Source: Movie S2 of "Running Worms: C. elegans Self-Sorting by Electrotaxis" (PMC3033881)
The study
The authors place C. elegans on a flat agar gel inside a standard DNA-electrophoresis box, apply a voltage across the box (typically 120 V), film the worms from above, and measure how they crawl. They compare wild-type worms, locomotion mutants and worms of different ages.

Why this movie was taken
It is part of the basic description of how individual worms crawl on the gel while the field is on. After an opening title card, one worm is seen, bright on a dark background, in a wide horizontal band between plain grey borders. Illumination is a white ring light and the camera is monochrome; there is no fluorescent marker. The genotype is not given for this movie; it is probably a wild-type (N2) young adult. The voltage and field direction are not given for this clip either. No clock or scale bar is visible in the frames supplied; an adult worm is about 1 mm long. The analysis recordings were taken at 1 frame per second, but the playback speed here is not stated.

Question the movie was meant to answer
How does a single worm move over the gel in the electric field, and do its heading, body posture or progress change along the way?

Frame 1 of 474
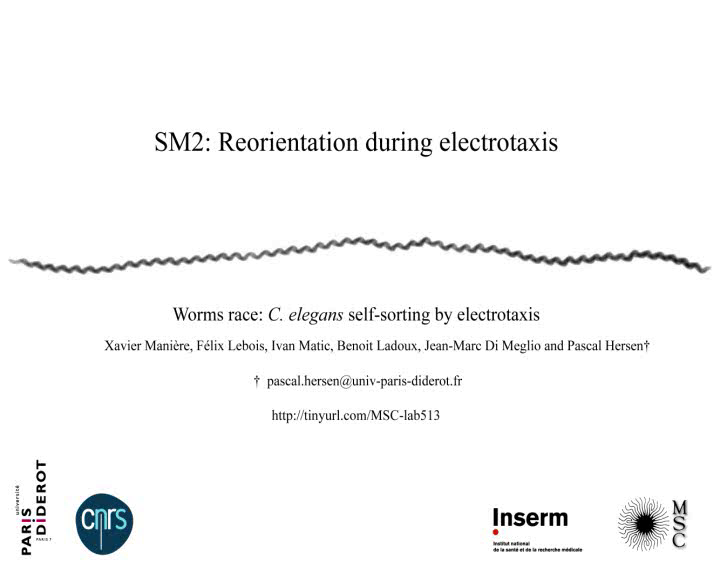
The system is a single C. elegans crawling on agar, steering by an electric field it senses through its own nervous system. The worm lies on its side and moves by passing dorsal-ventral bends from head to tail. Excitatory cholinergic motor neurons contract body-wall muscle on one side while GABAergic neurons relax the opposite side, and the pressurised body and cuticle spring back against them. The bends push on the groove the worm presses into the wet gel, which resists sideways slip, so the wave drives it forward. In other work, worms crawl toward the negative pole, straight along weaker fields and at wider angles in stronger ones. Amphid sensory neurons are involved, but which ones matter depends on the assay: ASH and ASJ were implicated in rotating fields, yet in a fixed field losing ASH had a small effect, losing ASJ almost none, and AWC contributed (PMC4801214). Heading can be corrected by gradual head-biased steering or by sharper manoeuvres such as reversals and omega turns, when command interneurons switch the motor programme. The movie tests how heading, posture and progress are linked.

No worm is being filmed yet: this is the title card, which announces reorientation. Its illustration, probably a worm's superimposed positions, shows a regular undulating track with gentle drifts in direction, consistent with sustained crawling along a preferred heading. It does not reveal travel direction, field polarity or the coming worm's state.

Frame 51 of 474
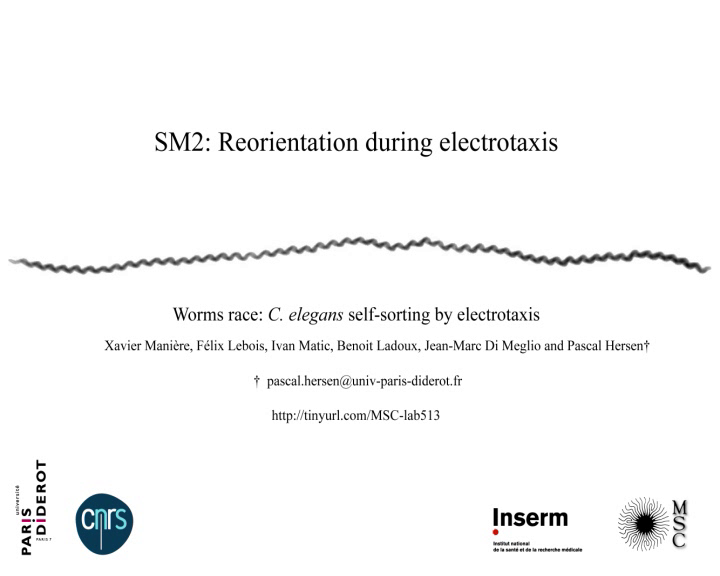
The worm's behaviour is still unobserved: the title card, with its printed track, stays unchanged through frame 51, so this interval says nothing about whether the animal is crawling, pausing or turning. These 50 frames should not be counted as time spent motionless, nor as a delay in responding to the field.

The opening note needs one caution: its account of muscle drive, gel traction and sensory steering is known from other work, and nothing in this movie has yet tested it. When the worm appears, a bend that starts at the head and travels tailward while the animal advances would show the forward motor programme. A wave running from tail to head with the body backing up would point to a switch to reversal. A lasting change in the direction of travel, rather than the side-to-side head swing within each undulation, would be needed to call it reorientation.

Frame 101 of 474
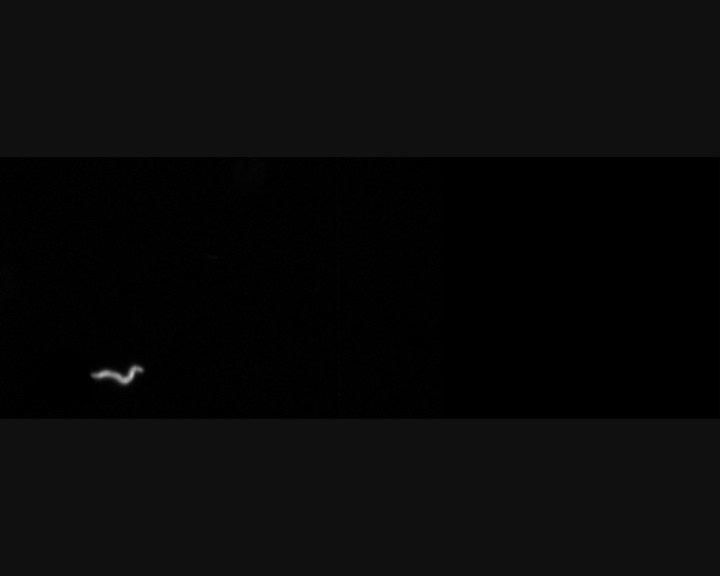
The worm now comes into view with its body wall muscles holding alternating dorsal and ventral bends, the posture of crawling on a gel rather than a coil or omega turn. About three bends of opposite sign fit along its length, so muscle on opposite sides is probably contracting at successive body positions, as expected if the motor circuit is carrying an undulatory wave.

The bends are unequal: one half of the body is only gently curved, while the other has a deep bend and a hooked tip. In crawling worms generally, bending is often strongest toward the head and fades tailward, so the hooked end may be the head, swinging sideways, with the thinner, straighter end the tail. That is a guess, since a turn or reversal just beginning could give a similar asymmetry.

Because this is the first view of the animal, it shows neither wave direction nor travel, and the heading relative to the field remains unknown.

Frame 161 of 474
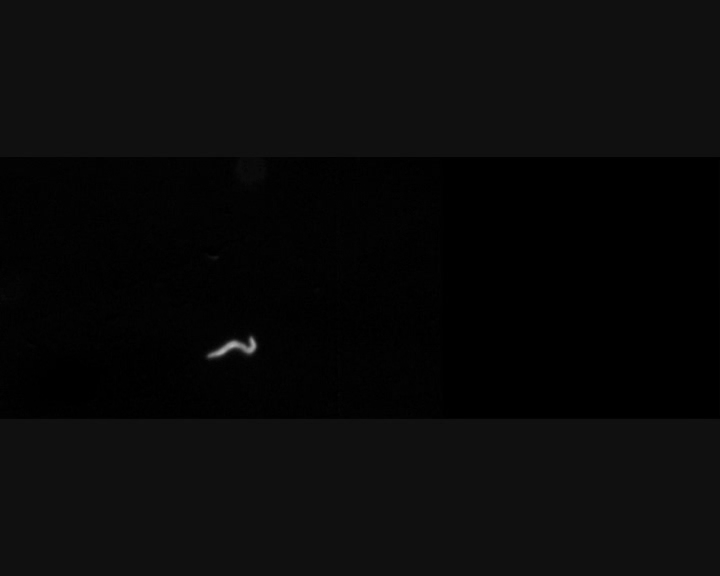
The worm is crawling forward, and its motor programme is now visible: each bend begins at the hooked leading end and passes back along the body to the slim trailing end. The leading end swings to one side and back about every 10 frames, giving some six undulations over about two body lengths of travel. This is the forward wave predicted earlier. The bends are strongest near the leading end and fade several-fold toward the other, which supports the guess that the hooked end is the head. The deep bend first seen was one phase of this rhythm rather than the start of an omega turn, and no coil forms.

Each bend stays nearly fixed on the gel while the body slides through it, so the worm largely follows its own track with little slip. It gains roughly a third of a body length per undulation.

Progress is fairly steady, while the path, level at first, drifts by about 20° from roughly frame 111 to 145 and then holds, the whole body axis tilting with it. That fits gradual steering, in which neck motor neurons make head bends slightly larger on one side and the body follows, but such a bias cannot be separated here from the large alternating swings. With field polarity unknown, the curve cannot be called a correction toward the cathode.

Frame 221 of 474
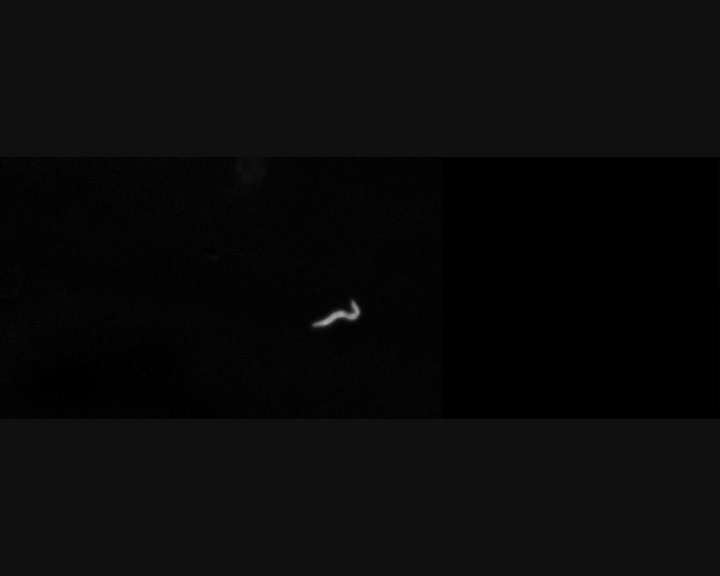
The worm keeps crawling head first, as the probable head still leads, and covers about two more body lengths. Its path is now almost straight, holding the oblique heading it drifted into earlier to within a degree or two. This looks like heading maintenance rather than continued turning. Previous work found worms holding a steady angle to the field, but the field direction needed to test that here is not given.

The head goes on swinging to both sides and sending each bend tailward without a break. The rhythm slows slightly, from about one undulation every 10 frames to one every 12–13 around frames 163–213, and progress falls by roughly a tenth. Distance gained per undulation stays about the same, so the speed change comes mainly from how often the motor circuit cycles rather than from more slip. A straight path through five undulations also means that left and right head swings cancel out in their effect on heading. No reversal or omega turn is visible.

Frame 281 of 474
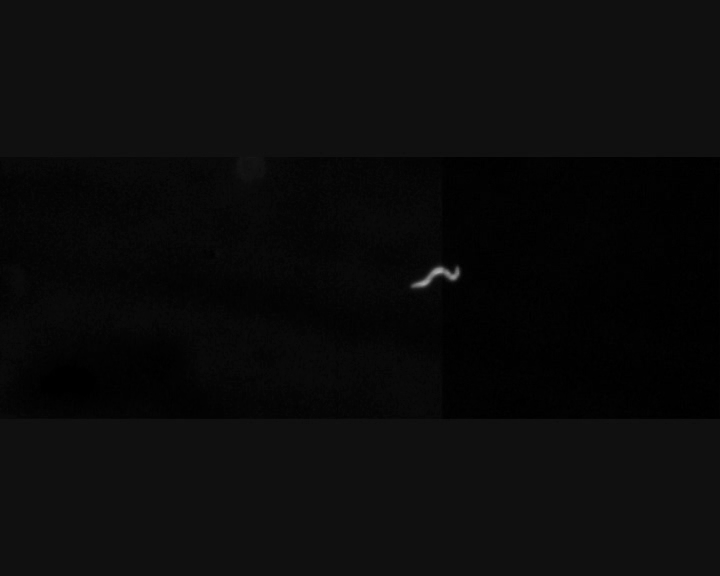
The worm breaks its steady crawl with a brief stall, then resumes on the same heading. Up to about frame 251 it crawls somewhat faster than before, with the undulation shortened to 9–10 frames and the path a few degrees steeper. Then the probable head keeps bending to one side until, at frames 256–260, it is wound into a tight coil while the rest of the body nearly stops. By 261–263 the head has uncurled and is still on the same side, and from 265 the alternating swings and tailward bends return. There is no sustained backing, and advance over the whole interval is a little under two body lengths.

The event is therefore a failure of one head swing to switch sides, rather than a general slowing of the rhythm. In forward crawling the head bend feeds the wave behind it, so a head held in one deep bend would leave the body little to propagate. The head may have been probing the surface, or the circuit may have been close to a reversal that was not carried through; these are guesses. After the stall the undulation is slower at first, about 15 frames for one cycle. Nothing here shows whether the field or an uneven spot on the gel caused it.

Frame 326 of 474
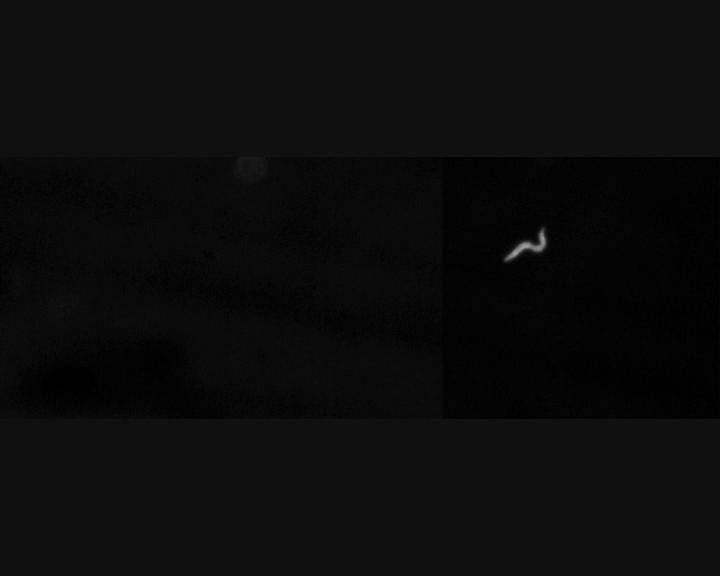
The worm has recovered its steady forward crawl after the stall. It advances about one and a half body lengths behind the same leading end, close to its pace before frame 251, so that slowdown was temporary and the forward motor programme restarted intact.

The bend behind the head at frame 281 sits at nearly the same place on the gel at 289, while the animal has moved on past it. The same holds for bends between 296 and 303 and between 303 and 311. Relative to the body these bends slide tailward, as expected when muscle contractions pass from head to tail with little slip, just as they did before the stall.

One undulation again takes 10–11 frames and carries the worm a little over a third of a body length. Recovery of both the rhythm and the distance per cycle argues against lasting damage, fatigue or a change to a slippery surface.

The heading stays oblique and becomes slightly steeper after 303. The tilt and strong head bend at 326 could begin a steering bias or be one phase of the undulation.

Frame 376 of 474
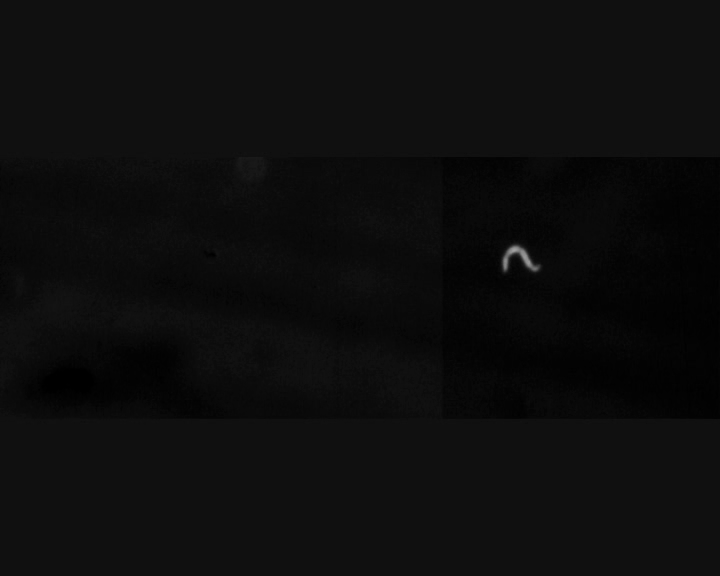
The worm breaks off its long run and reverses. It advances more and more slowly to about frame 348, then the probable head winds into a tight coil at 350–355, the same posture that accompanied the earlier stall. It loosens the coil at 356–358 as the tail slips back briefly, then winds up again until 365. The circuit seems to hesitate between programmes before one wins.

From 366 the head straightens and the slim former trailing end leads. New bends form at this end and stay fixed on the gel while the rest of the body slides through them and the head withdraws, so the wave now runs from tail to head. This reversed wave is a true motor-programme switch rather than a turn, because both ends can be followed throughout. By 376 the worm has slid back more than one body length along its track, about 0.8 in a straight line, at roughly three times its forward pace.

Bends are now deep along the whole body instead of fading from the head. In other work, AVA command interneurons act on A-class motor neurons, which can generate the backward rhythm themselves and are distributed along the cord (PMC5780044). That arrangement would let the tail lead the wave, although no neuron is observed here.

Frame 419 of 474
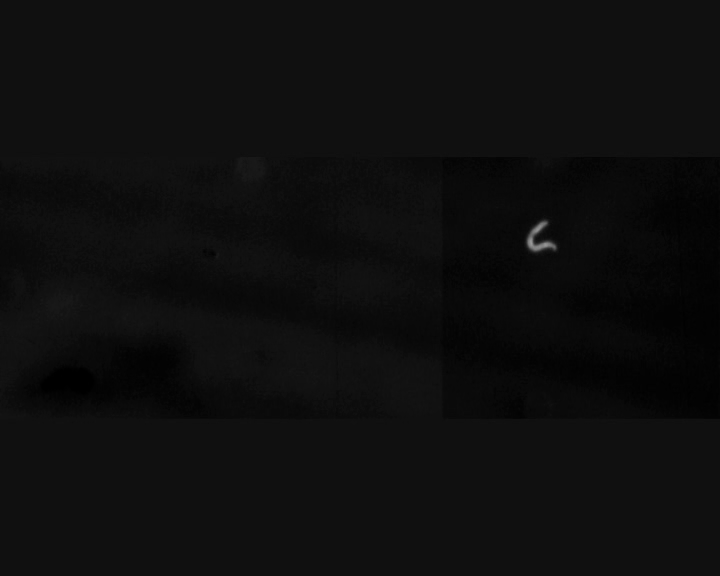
The worm continues its reversal, tail first, along a curving track; this is one long reversal rather than a completed turn. The tail keeps leading, each new bend forms there and passes toward the head, and by frame 418 the animal has slid roughly four more body lengths along its own winding path. The hairpin at 390 and the unfolding at 401–405 are deep backward-travelling bends passing along the body, since in each the tail end reaches new gel while the head end withdraws along the body's old outline.

Backing pauses twice, at about 381–385 and 396–400, when the head curls round until it meets the body and closes a loop. Each time the tail then resumes the lead, so neither loop became an omega turn. The head may be starting a turn that the backward programme overrides, but that is a guess.

Because the track curves right round, the body ends near where the reversal began, and from about 401 the tail travels toward the side the worm had been heading for. Its head therefore now points broadly away from the original heading. In other work, longer reversals are more often followed by omega turns (PMC3614513). At 419 the worm is strongly bent, and no new forward heading has been set.

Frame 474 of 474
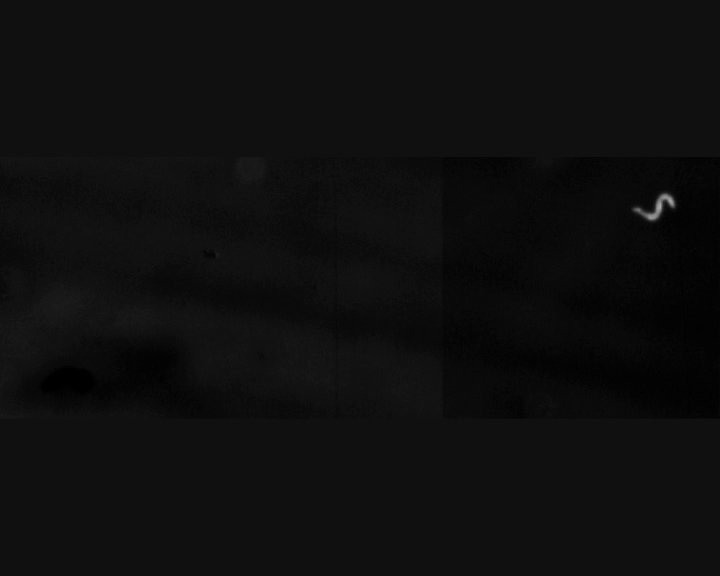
The worm ends its long reversal with a tight fold, probably an omega turn, then resumes a sustained run, probably forward. At frame 420 the backing stops: the head winds deeply inward while the tail, which had been leading, draws in. The body stays rolled in a ring until about 428, its two ends cross at 430–431, and it opens by 433–437 with one end leading away. The ends cannot be traced securely through the ring, so the turn type remains inferred. In other work, the omega bend is a steep ventral head bend that passes tailward as forward crawling restarts, helped by tyramine damping inhibition of ventral muscle (PMC3614513).

The body axis then swings through roughly 70° by about 456, so steering finishes what folding began. Bends again start at the leading end, and are deepest there and weaker toward the slender trailing end, favouring head-first travel. From 447 to 474 the worm covers about 1.7 body lengths, about twice as fast as in the first run. One undulation now takes about 7 frames rather than 10–11 and gains somewhat more ground, so the motor circuit is cycling faster and with larger bends along the body.

The new run returns to within about 10° of the first. The backward arc had left the head pointing broadly away, so the fold would serve to turn it back, as expected if sensory neurons restored a preferred heading. However, worms also reverse and turn without a field, and its polarity here is unknown.

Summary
A crawling worm passes dorsal-ventral bends along its body-wall muscle and pushes on the gel, while head steering or abrupt reversals and turns reset its heading. That circuitry is known from other work; the movie shows only posture and path. After the title card, the worm (from frame 101) makes a long forward run. Bends start at the leading end, probably the head, pass tailward, fade along the body and stay nearly fixed on the gel, with one undulation every 10–13 frames. The heading drifts by about 20° early on and then holds. A brief stall at 256–260, with the head tightly coiled, ends with the run resuming.

The run slows again before 348 and the head coils once more at 350–365. From 366 to 418 the worm makes one long reversal, tail first, with bends now running from tail to head at about three times the forward pace. Its track curves round over some five body lengths, with two pauses (381–385 and 396–400). It then rolls into a ring at 420–428, probably an omega turn, opens, swings its axis about 70° by 456, and runs off in roughly its original direction, about twice as fast as before.

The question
The movie largely answers how the worm moves: by a low-slip tailward wave during the run, by a reversed wave during the break, and by a deep fold before the second run. Heading, posture and progress all change. Gentle drift occurs within the run, and a sharp reversal and fold interrupts it. The first and last headings differ by only about 10°, so the episode looks more like an interruption than a lasting redirection. It does not show whether the field caused or guided any of this, because polarity, voltage and a field-off comparison are missing. In a companion movie a sudden drop in field makes a worm stop and coil, but nothing here reports a field change. Head identity after the fold and the exact turn type remain inferred, since the ends cannot be traced through the ring.

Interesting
First, the curved reversal leaves the head pointing broadly away from the original heading, and the fold is followed by a run that regains it. Sensory neurons may restore a preferred angle to the field, or it could be chance. Confidence is high for the return, low for the cause. In other work, a steady field strongly suppressed reversal-and-turn events (PMC4801214), which makes this one worth explaining. Rotate or switch off the field during the fold, in wild type and in worms lacking AWC, ASH or ASJ, and compare exit headings.

Second, speed follows rhythm. In the first run the distance gained per undulation stays near a third of a body length while the period varies, and the final run has a period of about 7 frames instead of 10–11 and a slightly longer advance. Arousal after the manoeuvre, or a different gel surface, could explain the final speed. Confidence is high for the rhythm change, low for its cause. Measure frequency, amplitude and slip over many turns.

Third, a tight head coil accompanies both the early stall and the later switch to reversal, and head curling recurs at both pauses in the reversal. The coil may mark a contest between forward, backward and turning programmes that is resolved differently each time. Confidence is low, from one animal. Image calcium in AVA, RIV and SMD across many stalls and reversals.

